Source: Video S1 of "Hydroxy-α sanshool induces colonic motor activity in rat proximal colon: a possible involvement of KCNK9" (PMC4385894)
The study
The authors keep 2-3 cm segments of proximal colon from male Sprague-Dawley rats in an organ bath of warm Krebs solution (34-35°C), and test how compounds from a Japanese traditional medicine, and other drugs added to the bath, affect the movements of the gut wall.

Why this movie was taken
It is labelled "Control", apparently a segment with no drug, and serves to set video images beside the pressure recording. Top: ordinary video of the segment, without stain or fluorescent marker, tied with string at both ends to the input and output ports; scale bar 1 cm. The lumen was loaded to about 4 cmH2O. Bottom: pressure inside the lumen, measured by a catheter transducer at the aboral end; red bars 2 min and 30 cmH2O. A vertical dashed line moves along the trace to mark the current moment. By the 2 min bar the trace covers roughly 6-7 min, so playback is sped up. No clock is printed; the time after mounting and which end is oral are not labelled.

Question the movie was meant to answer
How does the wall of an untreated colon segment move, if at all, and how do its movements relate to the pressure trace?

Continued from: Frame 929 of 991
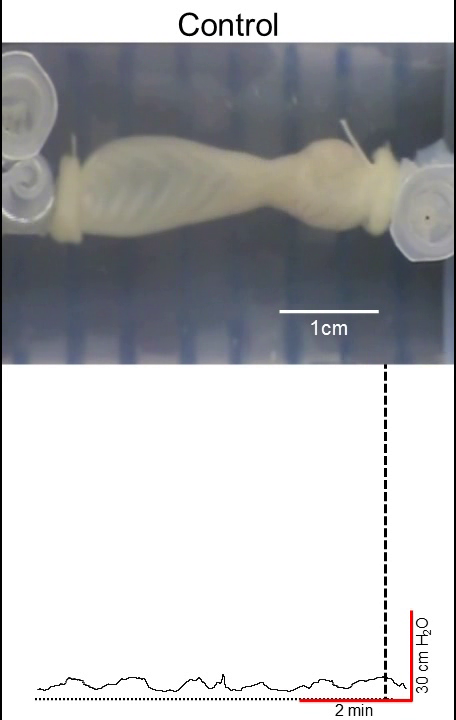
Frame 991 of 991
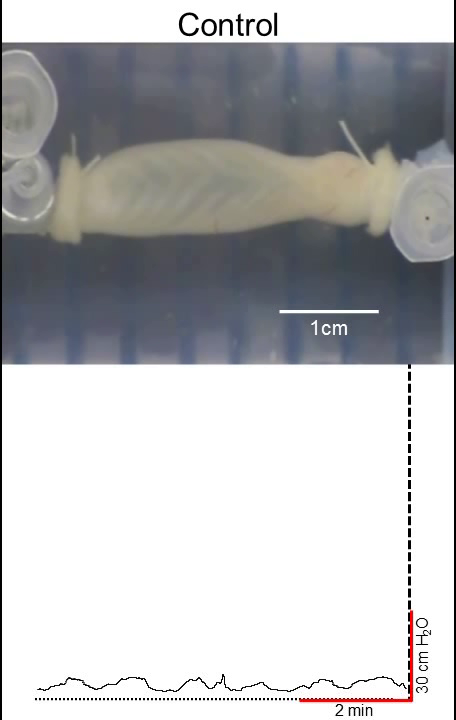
The colon completes its second near-full-length wave, with circular muscle recruited to within 6-7 mm of the long-thread tie before the drive fades. Over about the first 17 s by the cursor, the ring advances some 3 mm, then nearly stops where the earlier thread-end waists sat and loosens from about 5 to 6 mm. The relaxed wall behind becomes a long bulge with spread folds, while the pouch ahead shrinks to about 7-7.5 mm and stays opaque, so fluid has probably leaked back or left through a port. The wall opposite the thread meanwhile starts to taper and turn opaque beside its tie, narrowing by about 1 mm, as it did when earlier necks began; the next contraction is probably starting on schedule. The wall picture then holds still for the last 5-6 s while the cursor runs on, so nothing can be said about the wall there.

Pressure falls from about 7 to 3-4 cmH2O as more wall relaxes, with a brief bump to about 5 while the ring is parked. This resembles the previous crossing wave, whose parked ring came with a larger spike, so squeezing of the pouch stays a possible cause of both.

Undrugged, this colon thus contracts rhythmically and propagates variably, without visibly closing its lumen. The wall can probably drive this locally, but nerves and pacemakers remain unseparated.

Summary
The colon wall contracts rhythmically without extrinsic nerves, through bands of circular muscle that recruit neighbouring muscle ahead and relax behind. Times are estimated from the cursor. After an opening thread-end ring, necks form opposite the long thread at roughly 23, 84, 150, 216, 291 and 353 s, every 61-75 s, and a seventh is starting when the wall picture freezes near 406 s. All move one way, toward the thread tie, the strong ones at about 0.3-0.9 mm/s. The first, fourth and fifth lose strong narrowing within about 1 cm of the start; the second reaches mid-segment and stalls (about 105-120 s). The third and sixth cross most of the segment (150-213 and 353-405 s). The thread end narrows 30-46 s after every neck, and there too the narrowing drifts toward the thread tie. In the weak cycles only about 0.5-1 mm of narrowing marks the middle in between. Finer ripples about 6 s apart run along some necks. No ring visibly closes the lumen, so fluid probably leaks backward and mixes. Known candidate drives are pacemaker cells and enteric circuits; this movie cannot separate them.

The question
The movie partly answers it. The untreated wall clearly moves: it makes slow, non-occluding contractions that start opposite the thread and spread to a variable extent (frames 215-291, 387-513 and 857-977). Pressure swells from about 3 to 5.5-7 cmH2O roughly once per cycle, near the time that end contracts, though its rise begins up to about 10 s before or after the neck, and it falls as that wall relaxes. Thread-end contractions hardly register (frames 361, 827), except for a brief spike or bump while a strong ring is parked there (about frame 505 and near the end). A weak wave raises pressure almost as much as a crossing one, so pressure does not report propagation. Visible volume, taking the tube as round, falls by about a quarter during the sixth wave, so some fluid probably leaves through a port. In the paper's bethanechol movie of apparently the same segment, waves run the same way and two of three large pressure peaks come as the ring reaches the thread end. This hints that the thread end is aboral, where the sensor sits, but orientation, the rhythm's source and net transport remain unproven, and this is one segment.

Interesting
First, the initiating rhythm persists when strong spread fails (frames 541-857), so initiation and recruitment may be controlled separately. I am moderately confident, from few cycles. In whole rat colon, propagating long-distance contractions recur at a similar 0.65 per minute and tetrodotoxin abolishes them, while rhythmic contractions remain in the proximal part (PMC3618275). Diameter maps here, before and after tetrodotoxin or gap-junction block, with calcium imaging of pacemaker cells, would test this.

Second, the thread end follows every neck by a similar delay whether the middle contracts strongly or barely (frames 361, 513, 653, 827). I favour one wave with a weak middle over two independent sites, with moderate confidence; interrupted long-distance contractions that skip a relaxed middle are known in rat colon (PMC3618275). Passive emptying could explain part of the faint middle step. Severing conduction mid-segment, or recording muscle potentials along the wall, would distinguish these.

Third, relaxation behind the band varies: the second and sixth waves keep a long contracted stretch at first (frames 243, 897), whereas the ring later becomes short (frames 513, 929). Changing inhibition or contraction duration might set how leaky transport is. The variation is clear, its cause speculative. Nitric oxide synthase block, with diameter mapping and outflow measurement, would test it.

